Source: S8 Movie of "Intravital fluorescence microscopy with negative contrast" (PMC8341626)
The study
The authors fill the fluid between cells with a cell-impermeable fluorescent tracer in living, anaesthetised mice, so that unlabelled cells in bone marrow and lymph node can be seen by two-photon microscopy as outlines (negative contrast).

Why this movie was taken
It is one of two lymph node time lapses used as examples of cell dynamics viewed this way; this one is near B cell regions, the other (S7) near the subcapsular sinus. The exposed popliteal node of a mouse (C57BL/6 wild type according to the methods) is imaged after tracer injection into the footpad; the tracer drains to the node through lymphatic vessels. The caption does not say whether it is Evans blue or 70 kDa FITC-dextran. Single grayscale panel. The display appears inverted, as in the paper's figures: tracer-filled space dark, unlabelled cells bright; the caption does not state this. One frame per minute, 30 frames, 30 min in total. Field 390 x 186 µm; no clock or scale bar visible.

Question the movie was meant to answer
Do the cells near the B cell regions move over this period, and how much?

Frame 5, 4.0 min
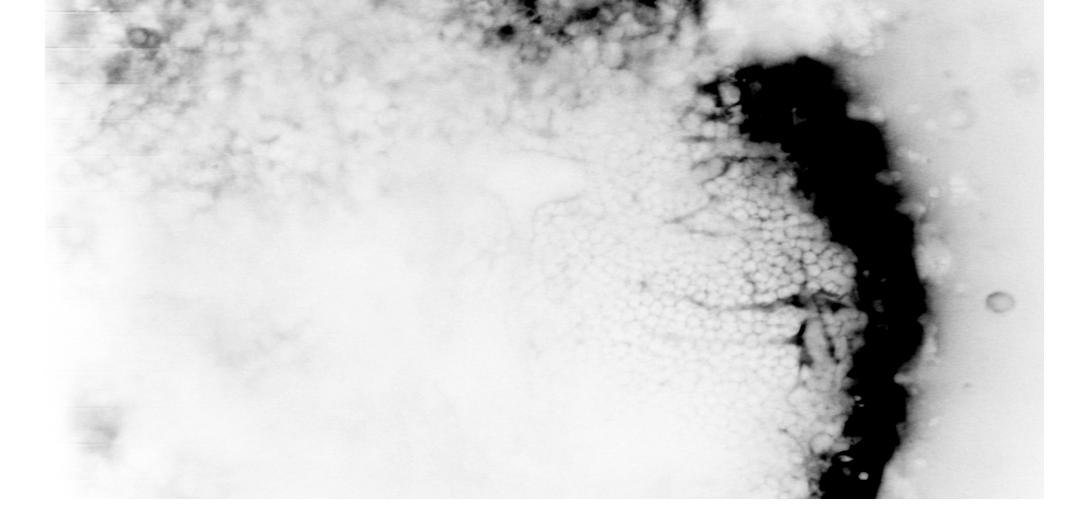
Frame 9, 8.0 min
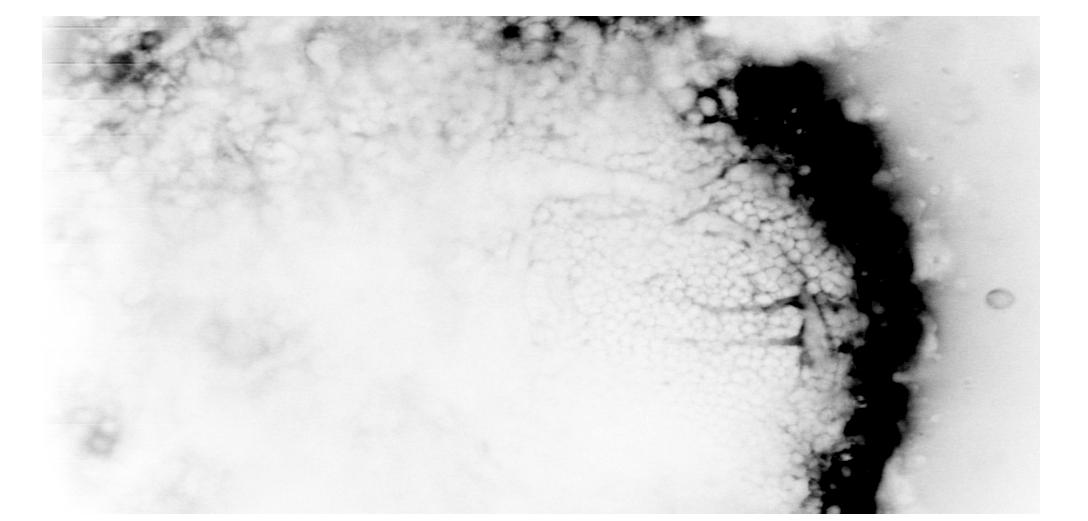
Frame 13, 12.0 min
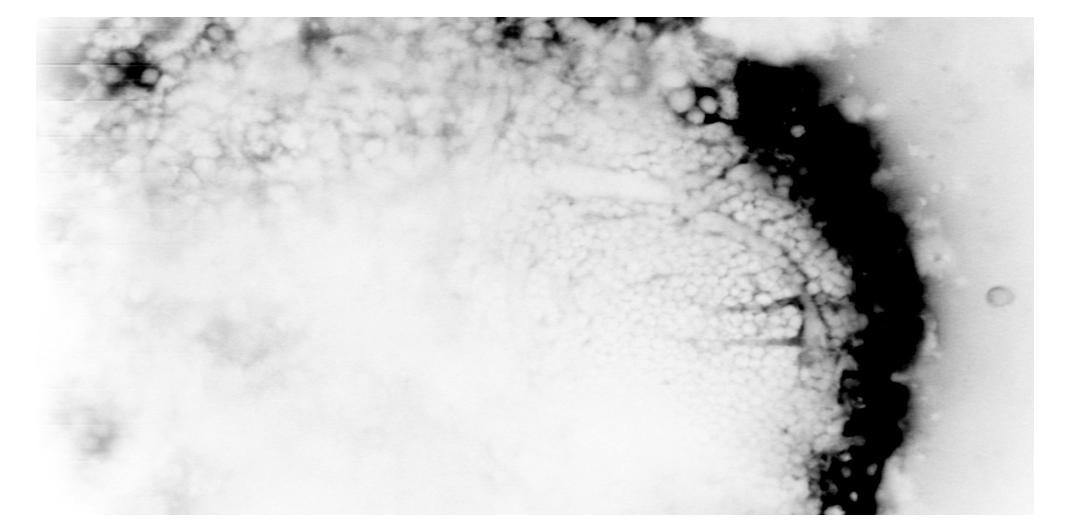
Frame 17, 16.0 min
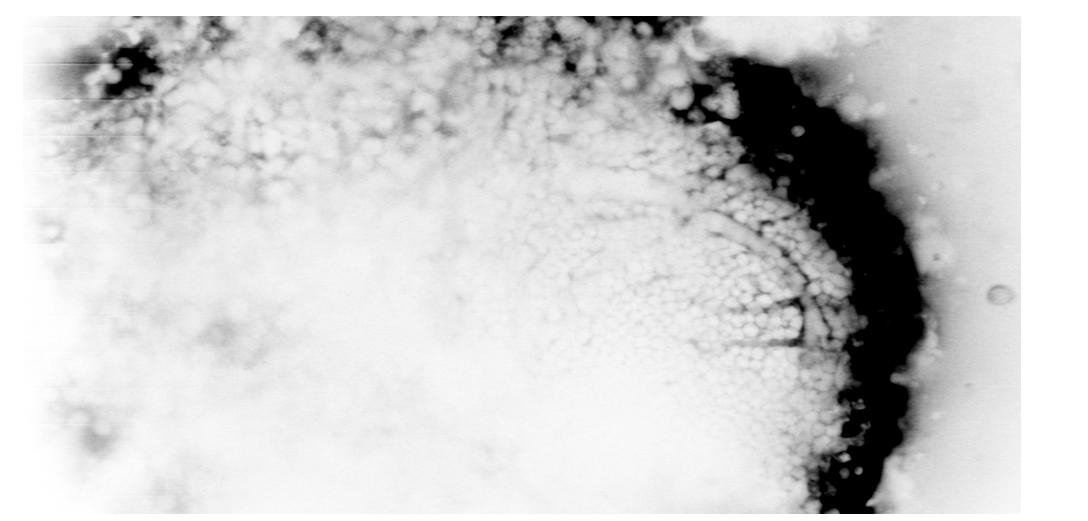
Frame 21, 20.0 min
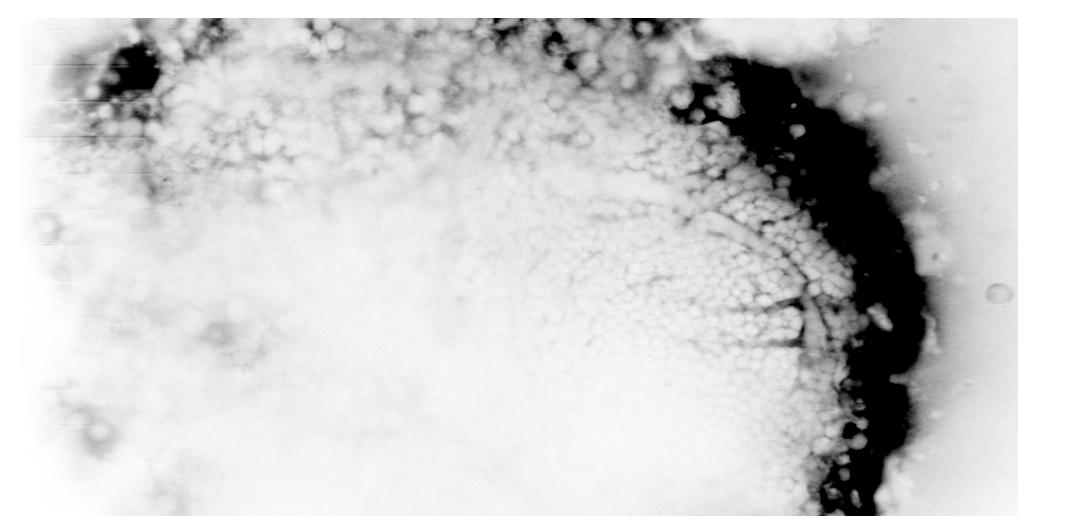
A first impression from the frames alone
The presumed follicular B cell layer stays almost locked in place for 26 minutes. Seen: after the section wanders in depth and returns, the mosaic at 29 min closely matches that at 3 min, and neighbours persist through the steadier stretch between. The earlier notes estimate outline displacement at about 0.5 µm. Known: follicular B cells in living nodes usually crawl several µm per minute, so neighbours should have been exchanged many times. Inference: these may be a confined or resting subset, a different cell type, or B cells slowed by cooling, poor oxygenation or pressure in the exposed node. Apparently moving cells in the nearby sinus argue against complete tissue arrest. Most intravital work tracks sparse transferred cells, so an unlabelled view of every neighbour could reveal a static fraction that such tracking misses.

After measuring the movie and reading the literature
Packed lymph node cells barely move
In one film of an exposed mouse lymph node, the tightly packed small cells under the sinus, probably B cells, kept their positions to within about a micrometre for 19 minutes, but nothing in the film shows whether this is normal or caused by the preparation.

What cannot be tested comes first. The movie carries no cell label, temperature, perfusion record or tracked control B cell, so the cause of stillness and the identity of the cells stay open. This is one movie of one node.

What is seen is clear. In the sharp shallow mosaic beneath the sinus floor, 160 of 168 image blocks stay within 1 µm over 1 min, 149 over 7 min and 147 over 19 min. Chance gives 4%, and artificial displacement of 1 µm rms would leave 68%. Cell detection agrees, less strongly: 67% of cells have a match within 1 µm after 19 min and 83% within 2 µm, against 31% by chance. Only 64 of 122 cells could be chained throughout; they moved 0.5 µm at the median, but the lost 58 might include movers.

The claimed 26 min is not secured. Frame 30 jumps back laterally and apparently in depth, and its right sinus matches frame 4 at 0.98. It may show the tissue returning, or an early frame out of place. Frames 10-29 give 19 min without it.

Is the stillness special to this layer? My first draft said no; a depth-matched test speaks against that. With the particle outside the capsule matched, frames 10-17 keep 149 of 168 blocks in the mosaic but only 46 of 220 in the upper-left region, 57 after a smooth warp is removed. Tilt or local depth change may explain this, because frame 30 regains 180 of 220 there if it is in order. In S7 one packed patch is also still, 57 of 72 at 19 min, while the left parenchyma declines to 136 of 195 by 7 min and 26% by 19 min. The right sinus is not distinguishable at 1 min (96 of 108) but falls to 11 of 108 at 11 min.

B cells in a popliteal node held at 36-38 °C averaged 7.9 µm/min, so these cells, if B cells, are far slower. I still favour suppression by the preparation, at about 45%; a resting B-cell fraction (20%) and another packed cell type (17%) remain live.

The paper already says the follicular B cells of S8 are less motile than sinus cells, and its lymph-node figure is static. Only the measured degree of stillness and the caution are added. A warmed, perfused node with labelled B cells would decide.

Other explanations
1. Genuine resting or confined follicular B cells, missed by sparse transfer. For: the mosaic holds while the upper-left region changes at matched particle depth (149/168 versus 46/220). Against: naive B cells migrate near the sinus in PMC6105623; its largely immotile Blimp-1+ cells belong to a secondary response. About 20%.
2. Packed cells that are not follicular B cells. For: no label; caption says only 'near B cell regions'. Against: resembles the follicle in Fig 2e and text calls S8 cells B cells. About 17%.
3. Stromal or matrix pattern with hidden exchange. For: conduits are fixed. Against: round bodies at about 4.3 µm spacing stay recognisable; 88% below the clefts. About 6%.
4. Registration, averaging or splicing. For: drift-corrected, f30 odd. Against: a rigid shift cannot freeze cells, other regions change, f10-f29 suffices. About 5%.
5. Photodamage (about 70 mW) or other. For: none measured. Against: sinus cells still change, though some may be carried by flow. About 7%.

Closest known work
Nearest: PMC8341626 (source, opened): same movie, follicular B cells 'less motile'; left as new is only a measurement of the stillness and a caution on cause.
PMC9627044 (opened at passages): transferred B cells, popliteal node at 36-38 °C, 7.9 ± 4.7 µm/min WT, 4.0 ± 2.9 DOCK2-deficient; same organ, moving, sparse labelled cells.
PMC6105623 (opened at passages): naive and memory B cells patrol the subcapsular region; Blimp-1+ cells there largely immotile; secondary response.
PMC7050419 (opened at passages): mandibular node at 37 ± 1 °C, T cells 12.67 µm/min; does not test cooling.
PMC4865483 (opened at passages): no useful temperature passage. Ten searches are the limit and nine were used; no paper testing a whole-neighbour static B-cell fraction was found.

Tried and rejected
Node-wide stillness, argued in my first draft: withdrawn, since the depth-matched test went against it. One-minute stillness as evidence: dropped, since a sinus region also passes it. f4-f30 as main proof: dropped, frame order unresolved. A proven splice: not proved, landmarks look late. A dark hook as a clock: matched early frames too (0.84-0.93). S7's last frame shows no such jump. First block script gave no output, rewritten.

